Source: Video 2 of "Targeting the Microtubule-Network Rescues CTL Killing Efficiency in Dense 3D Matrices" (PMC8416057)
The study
The authors embed primary human cytotoxic T lymphocytes (CTLs; CD8+ T cells activated with anti-CD3/anti-CD28 beads) in 3D bovine type I collagen gels of 2, 4 or 5 mg/ml, and study their migration and their killing of tumour cells.

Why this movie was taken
It is one of a set of three, one per collagen concentration; this one is 4 mg/ml. No drug is mentioned for it. Nuclei are labelled with overexpressed Histone 2B-GFP (green); the collagen is not labelled. Light-sheet microscopy, 20× objective, 37°C, one volume every 30 s for 30 min (61 frames). Single panel: a 3D box view from Imaris. Coloured lines are computed nucleus tracks; their colour encodes time (bar lower right, blue early to red late, with the clock below it). Scale bar 40 µm.

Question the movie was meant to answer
How do CTLs move through collagen of this concentration, in distance, speed and directedness?

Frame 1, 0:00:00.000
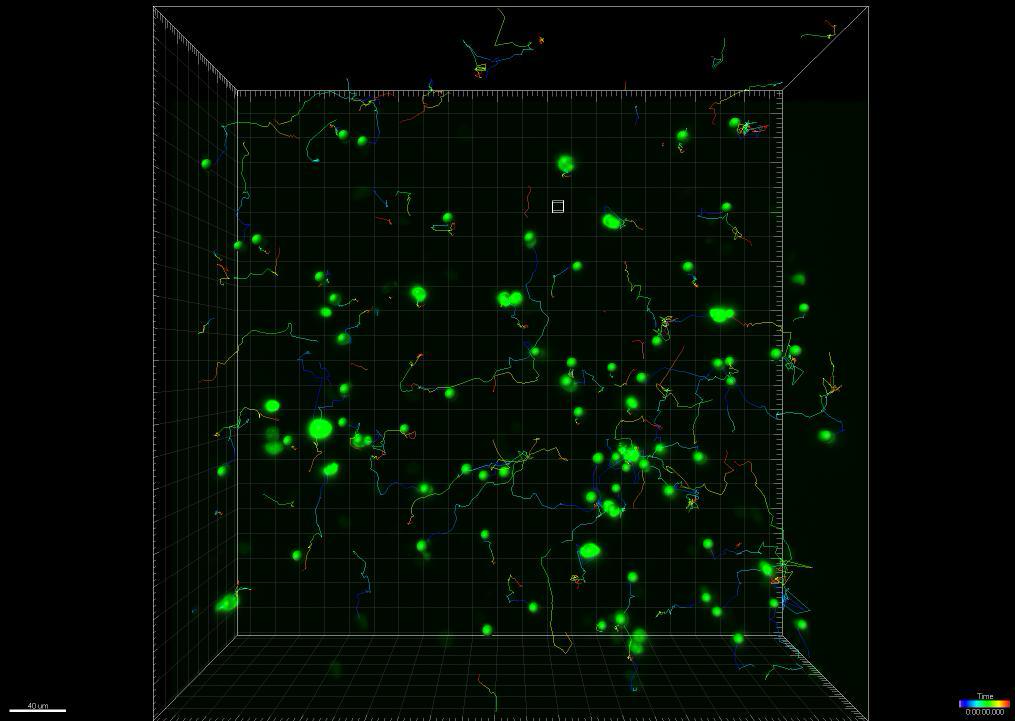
Activated human CD8+ T cells sit here in a 4 mg/ml collagen I gel, a rough stand-in for the fibrous tissue that CTLs must search to find target cells. From other work, leukocytes in such matrices can move in an amoeboid way: adhesion is weak, myosin II contracts the rear, and the cell body is squeezed forward (PMC9072638). T cells mostly squeeze through pores rather than digest the matrix. The nucleus is the largest, stiffest organelle, so denser collagen should slow cells or make them go round narrow gaps. H2B-GFP marks chromatin, so we follow nuclei; cell bodies, protrusions and the fibres filling the dark space are unseen.

At time zero the CTLs are scattered through the volume, singly and in a few clusters. The shaded, nearly equal-sized spheres are probably tracking markers laid over nuclei, so their roundness says nothing about squeezing; only the haloes and the larger bright bodies show nuclear outlines. Those bodies are probably touching cells, blasts or very strong expressers.

The tracks already drawn cover the whole half hour, so they preview the behaviour: some cells will travel roughly 100 µm or more along fairly persistent, bending paths, while others stay in tight knots. Several paths run close together, perhaps along shared gaps or aligned fibres. Motility therefore differs greatly between cells in one gel.

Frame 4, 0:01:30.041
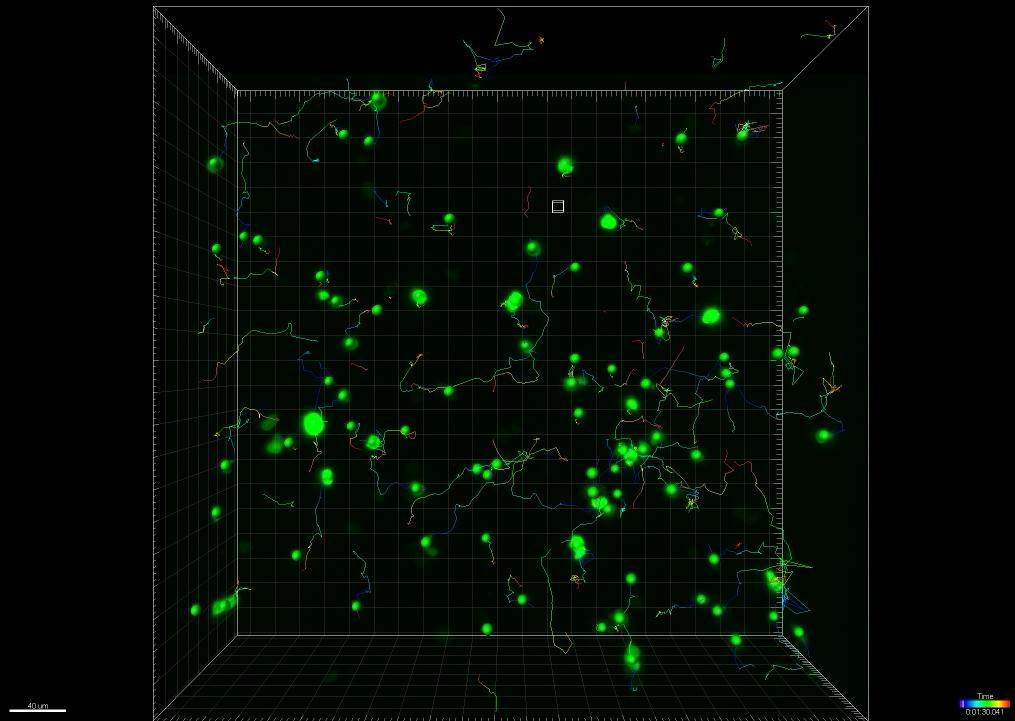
The CTLs are already migrating, but unevenly and in short steps. In 90 seconds the fastest nuclei advance roughly 10-12 µm, or about 7-8 µm/min in this perspective view, several others 7-9 µm, while nearly half shift less than 3 µm. One CTL low in the gel barely shifts in the first 30 s, then sets off. Such stop-and-go fits amoeboid crawling in which a cell probably waits until its front finds a passable gap and contraction pulls the nucleus through.

Several of the large bright bodies now look like touching pairs: an oval one resolves into two lobes, and side-by-side nuclei swing into a steeper alignment. These cells are probably crawling around one another; activated T cells are known to adhere through LFA-1 and ICAM-1, though overlap in depth or one bent nucleus could mimic contact. The largest body stays single and round.

A few nuclei appear or fade, most likely by entering or leaving the imaged depth rather than by division or death.

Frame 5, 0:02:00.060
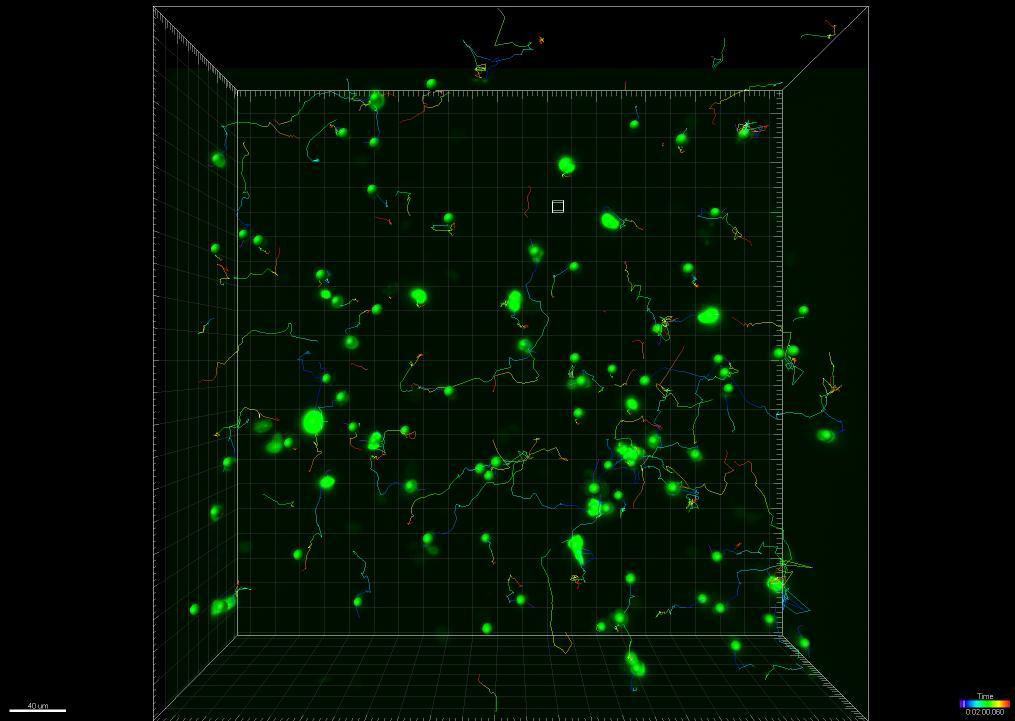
The CTLs keep crawling at very unequal rates. Over these 30 s most nuclei shift less than 3 µm, a few advance 4-6 µm, and one near the lower right edge of the gel covers about 8 µm, though perspective may exaggerate it. This spread is expected if each cell's progress depends on the local gap it meets.

The clearest changes are in the groups. In the busy lower-right part of the gel, one bright two-lobed body draws into a wedge with a tapering end. This could be a nucleus deforming as it is pushed through a narrow gap, or a cell edging out from behind its neighbour; without the membrane or fibres visible, I can't choose. Nearby clusters look more compact, while a pair at the bottom separates into two clearer lobes, so these contacts are being rearranged. The background also brightens, which may exaggerate the apparent merging.

Nuclei newly visible near the top probably moved into the imaged depth; no division is seen.

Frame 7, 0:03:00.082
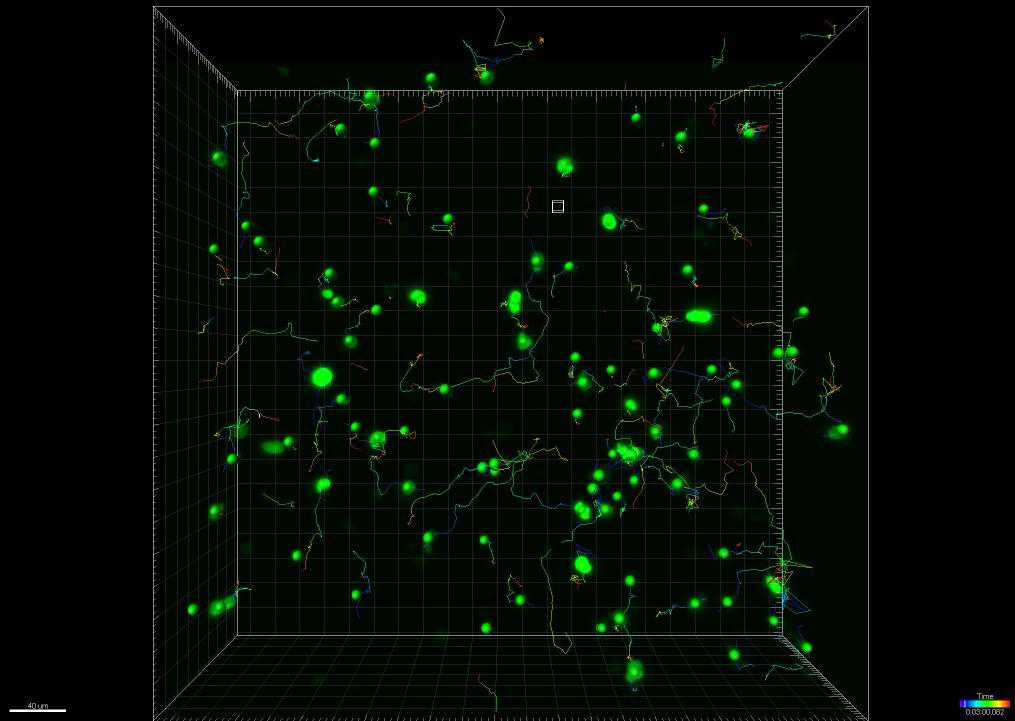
The CTLs go on crawling while their contacts break and re-form. Three nuclei right of centre shift by about 10 µm in this minute and pass close together, while many elsewhere barely move. The wedge-shaped body noted earlier lengthens, moves roughly 10 µm down the gel, then becomes a compact oval. That suits a nucleus recovering after a tight gap, but two cells lining up in depth would look the same. Just above it, a tight group opens into separate nuclei, so those contacts were loose. The bottom pair merges in outline, and a bright body at right stretches into two lobes without clear chromosome separation, so touching cells are likelier than division.

The largest body is an outlier: it shifts only slightly, then appears almost 30 µm away within 30 s, over a small nucleus's position. That is far faster than typical T-cell crawling, so it was probably carried passively, perhaps as a loosely held cell or clump, or is a different object coming into view.

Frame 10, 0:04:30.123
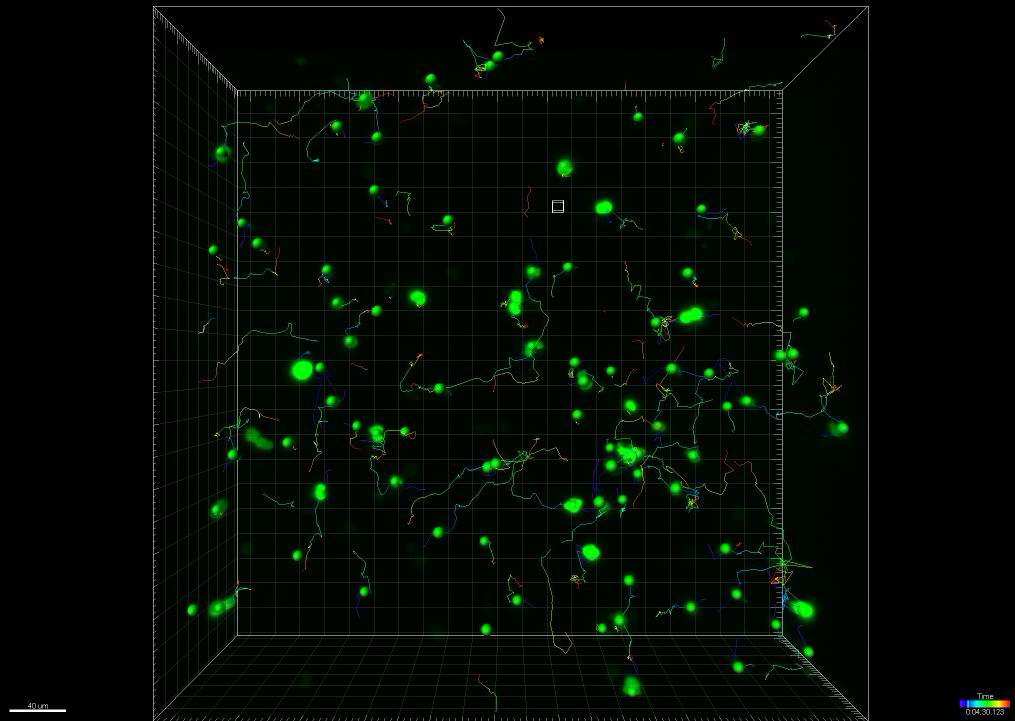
The CTLs still move at independent rates and in different directions, so the gel as a whole is not drifting. Two nuclei right of centre advance about 13 µm in 90 s, roughly 9 µm/min, and several at left-centre about 8-10 µm, while many barely shift. A bright pair near the lower right corner is faster, nearly 30 µm outward in projection, though perspective inflates this.

The groups look mobile rather than stuck. One bright body low in the gel opens into two lobes, then closes within 30 s; another at upper right becomes lobed, then lies lengthwise. This reversal suits cells rolling around each other and argues against division.

The largest body keeps its round shape, glides about 15 µm and uncovers the small nucleus beside it. This pace is within reach of crawling, so passive carriage is less certain.

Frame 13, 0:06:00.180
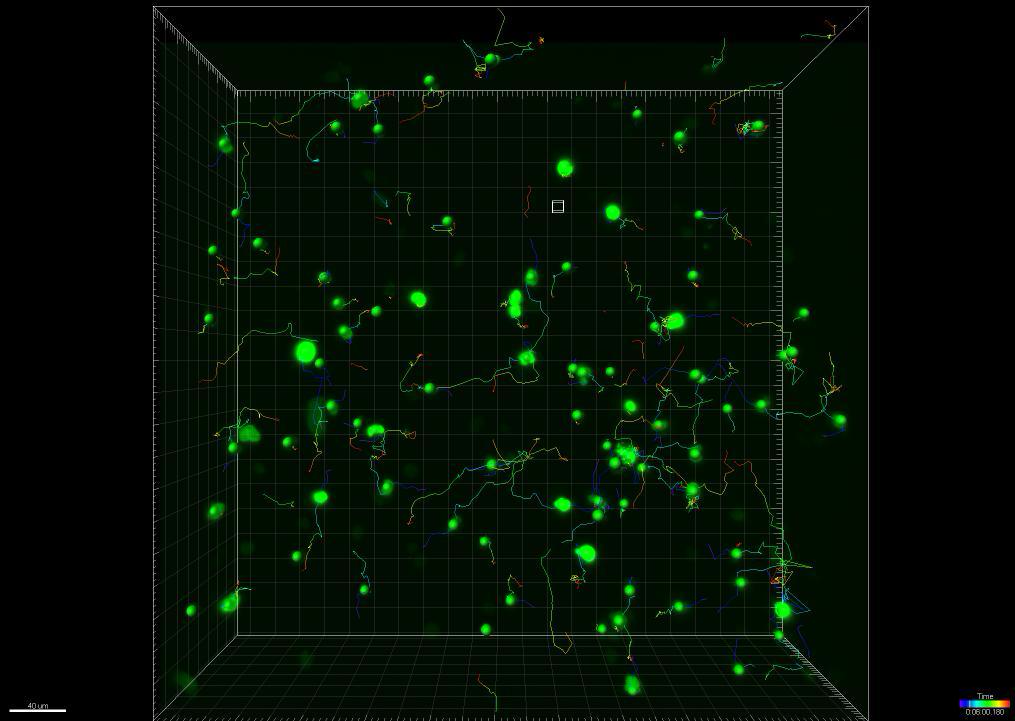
The CTLs keep crawling independently, and some are now changing from travel to local searching. Right of centre, one nucleus advances about 17 µm in 90 s, roughly 11 µm/min, closing a gap of about 26 µm to a neighbour that moves only slightly; contact is possible, but depth is uncertain. Just below, another moves about 12 µm to the edge of a tangled later stretch of its track, so it will probably be held there, by a tight pore or by contact with another cell. Long-range migration and confinement can thus be successive states of one cell.

Contacts also differ in stability. The bright pair at upper right becomes compact while moving about 12 µm, whereas the two-lobed pair near centre barely changes.

The lower-right bright pair springs back about 18 µm within 30 s, so its earlier outward run was not persistent crawling; passive movement or a depth or tracking error is likelier. A faint elongated body at left-centre appears only as the background brightens, so I don't read it as a squeezed nucleus.

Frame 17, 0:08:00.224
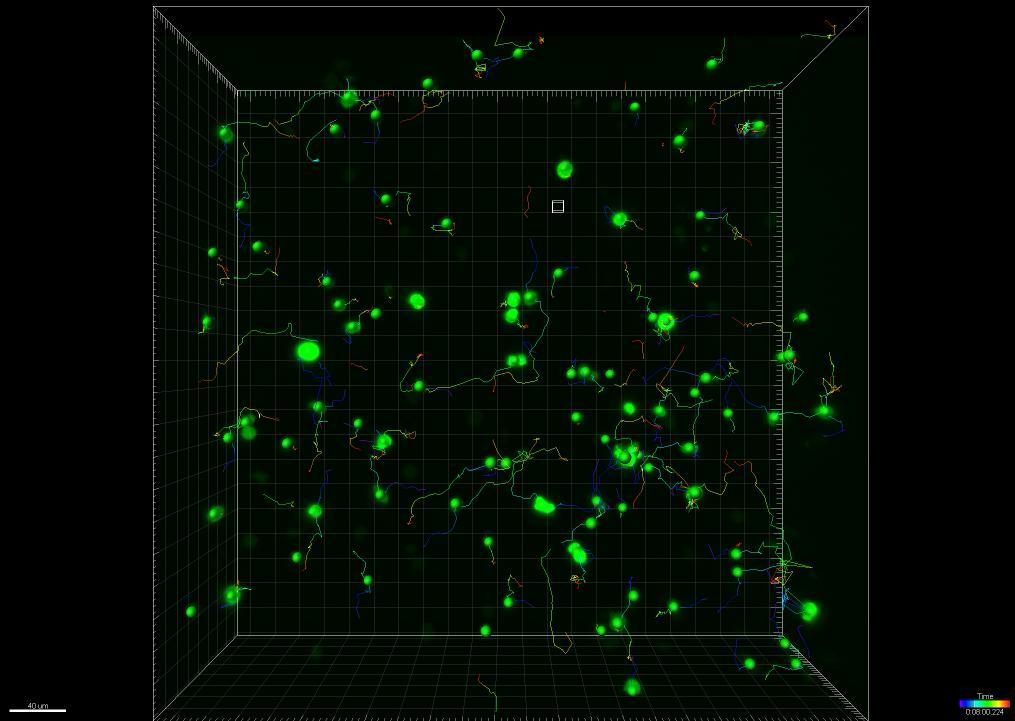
The CTLs keep exchanging neighbours as they crawl, so most contacts here last minutes or less. Near the top of the gel, two overlapping nuclei part steadily in opposite directions, reaching nearly 30 µm apart in two minutes. That is far too fast for sister chromosomes, so two separate cells are leaving each other, though perspective inflates the distance. Meanwhile, a third nucleus crawls about 15 µm to the side of the stable two-lobed pair near the centre, covering roughly half of that in the last 30 s. At the right edge, two CTLs approach each other by about 20 µm.

A bright body in the lower part advances about 13 µm while its outline changes from round to oblong, consistent with either squeezing or two cells rolling together. The cell expected to stall at its tangled track has indeed moved only 2-3 µm. The lower-right body again runs outward, about 20 µm in the last minute, weakening the idea of a single error. The new rings are probably markers drawn within bright bodies, not hollow nuclei.

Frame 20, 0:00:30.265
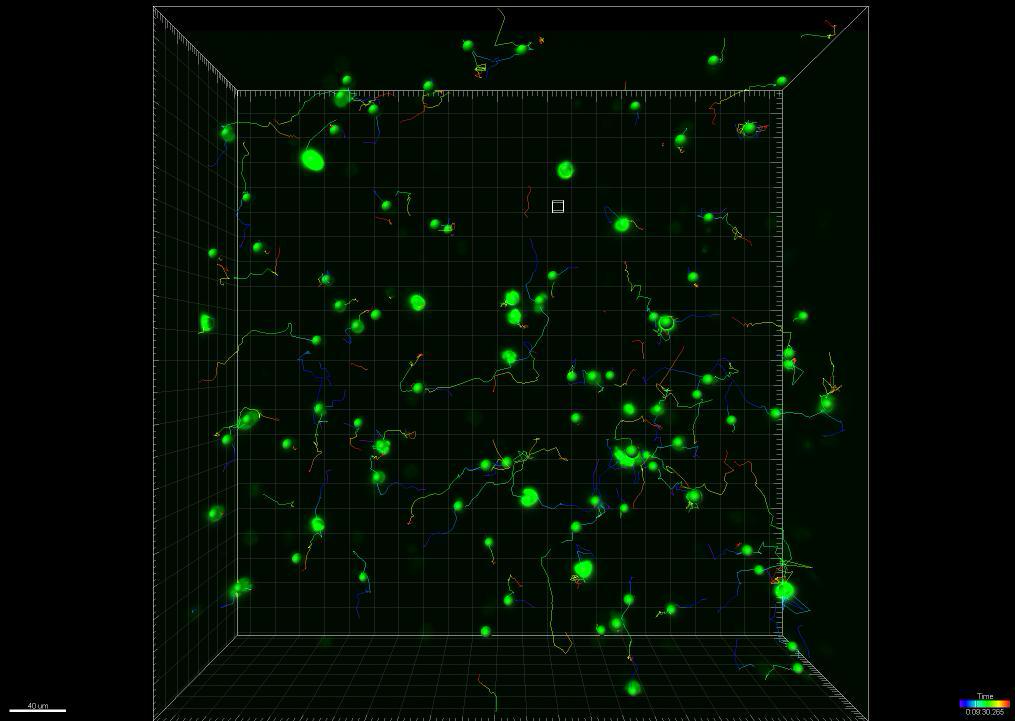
The CTLs keep crawling at their own pace over these 90 s (the frame clock reads 9:30). One at lower right covers about 16 µm, roughly 11 µm/min, while many shift only 1-3 µm. The two cells parting near the top still separate, now almost 40 µm apart, so each holds its heading after contact.

Bright bodies are reshaping as they move. One low in the gel goes from oblong to a bent, tapered form, then rounds up about 12 µm away; the two-lobed body beneath it also becomes compact. Nuclei recovering from a tight gap or pairs rolling together both still fit. The long-lived central pair now shows two distinct round bodies with a gap between them, so its members were probably two cells and that contact is ending too. Just below it, a separate two-lobed body draws into one notched outline.

The largest body vanishes, and a similar one appears about 140 µm up the gel within 30 s while neighbours barely move. Crawling is excluded if this is one object; passive carriage or a second object is likelier. The lower-right body snaps inward about 20 µm, then stops, so its swings are still not persistent migration.

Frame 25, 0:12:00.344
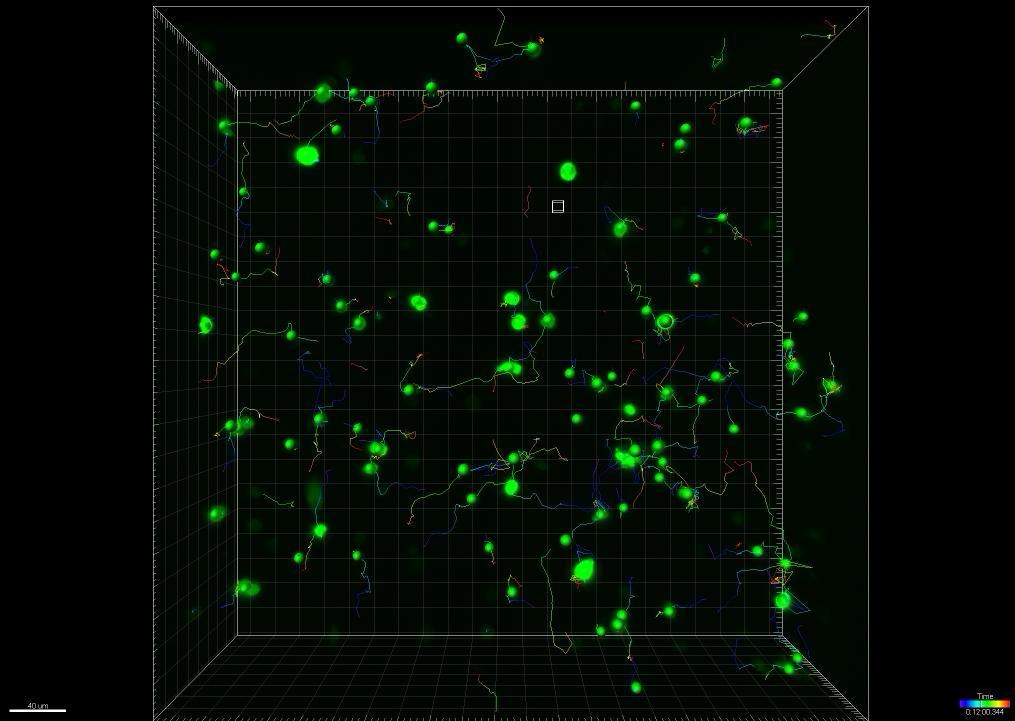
The CTLs keep mixing persistent crawling with stop-and-go movement. Over 2.5 minutes, one near the lower right edge of the gel, one left of centre and one passing the central pair each advance 17-19 µm, about 7 µm/min, with no long pause. Another at the right edge creeps about 8 µm in two minutes, then covers roughly 11 µm in 30 s. That burst is what a front finding a passable gap would produce, though a change in depth could add to it.

Contacts are still made and reshaped. Near the bottom, one nucleus crawls to within about 7 µm of its neighbour by 11:00 and stays there. The central notched body reopens into a broad, bent shape, and a nearby bright body passes from round through an upright two-lobed form to a compact oval while moving about 14 µm. Touching cells or bending nuclei fit both.

The newly seen largest body has moved only about 5 µm, showing no continued rapid drift, so a separate object entering view looks likelier than carriage.

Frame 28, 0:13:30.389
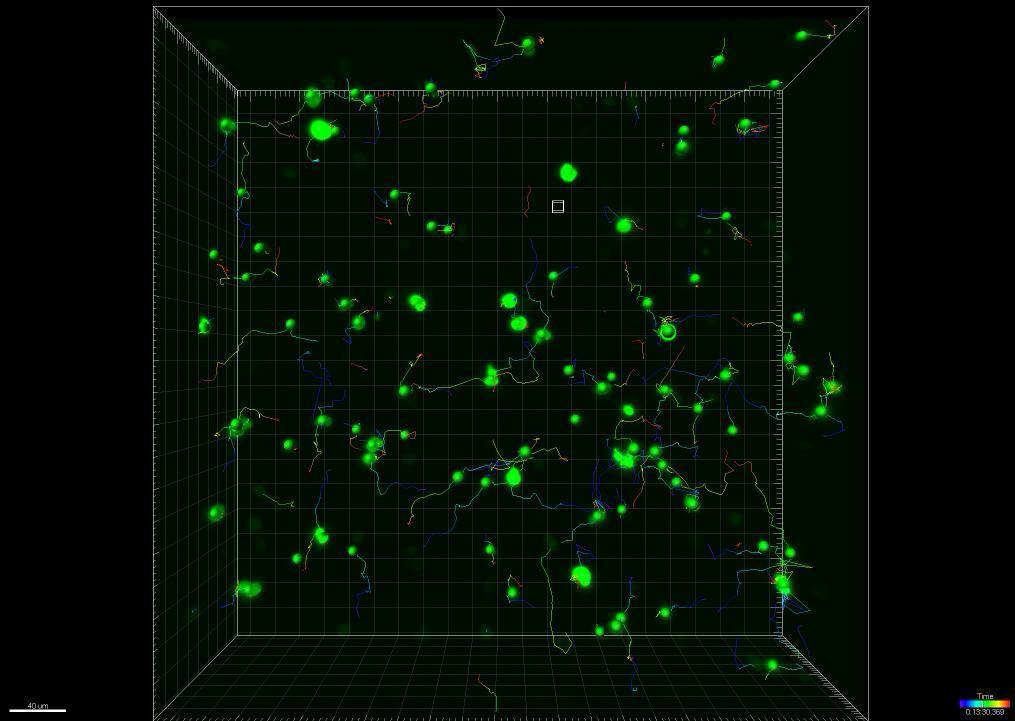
The CTLs keep taking separate routes, and their groups turn and split while travelling. The central body moves about 14 µm in 90 s, swinging from a broad, bent shape lying across the gel to two upright lobes. One lobe seems to lead and the other follows around, so either two touching cells roll past each other or one nucleus is pinched at a gap. A fainter neighbour above it travels about 12 µm and becomes lopsided. Its plotted path seems to lead close to where the central body was, which could mean a shared gap in the collagen.

Lower in the gel, one CTL crawls steadily about 15 µm toward a bright body, roughly 10 µm/min, while many others stay within 3 µm.

The largest body does move again: it glides about 21 µm in steps of 6-10 µm and now overlaps a small nucleus. That corrects my inference from its pause. Its pace is high but within reach of crawling, though passive drift remains possible. A few nuclei disappear, probably out of the imaged depth.

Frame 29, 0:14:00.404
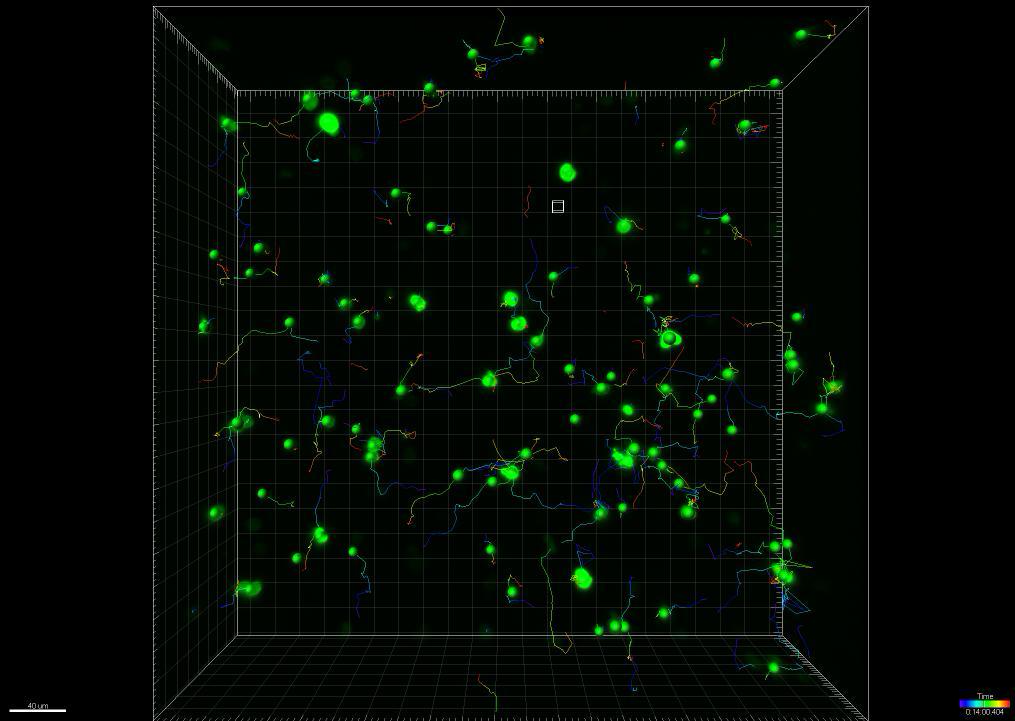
The CTLs' nuclear outlines change here faster than the cells travel, so shape is a passing state of movement. The central body's two upright lobes become one compact, round outline within 30 s while its centre moves only about 3 µm. That would suit a nucleus recoiling once free of a gap, or one touching cell slipping behind another. Its fainter neighbour loses its lopsided shape while advancing about 5 µm, still toward the central body's earlier position, which modestly supports a shared route. Conversely, the bright body low in the gel flattens into a broad wedge as the CTL heading for it closes another 5 µm or so, and one right of centre bulges to a three-cornered outline.

Near the right edge, two pairs roughly halve their gaps, to about 7-9 µm, though depth may hide separation. The largest body glides about 8 µm more and looks oval, so crawling and drift both remain possible. Many CTLs barely move. Three nuclei appear and one disappears, probably by changing depth.

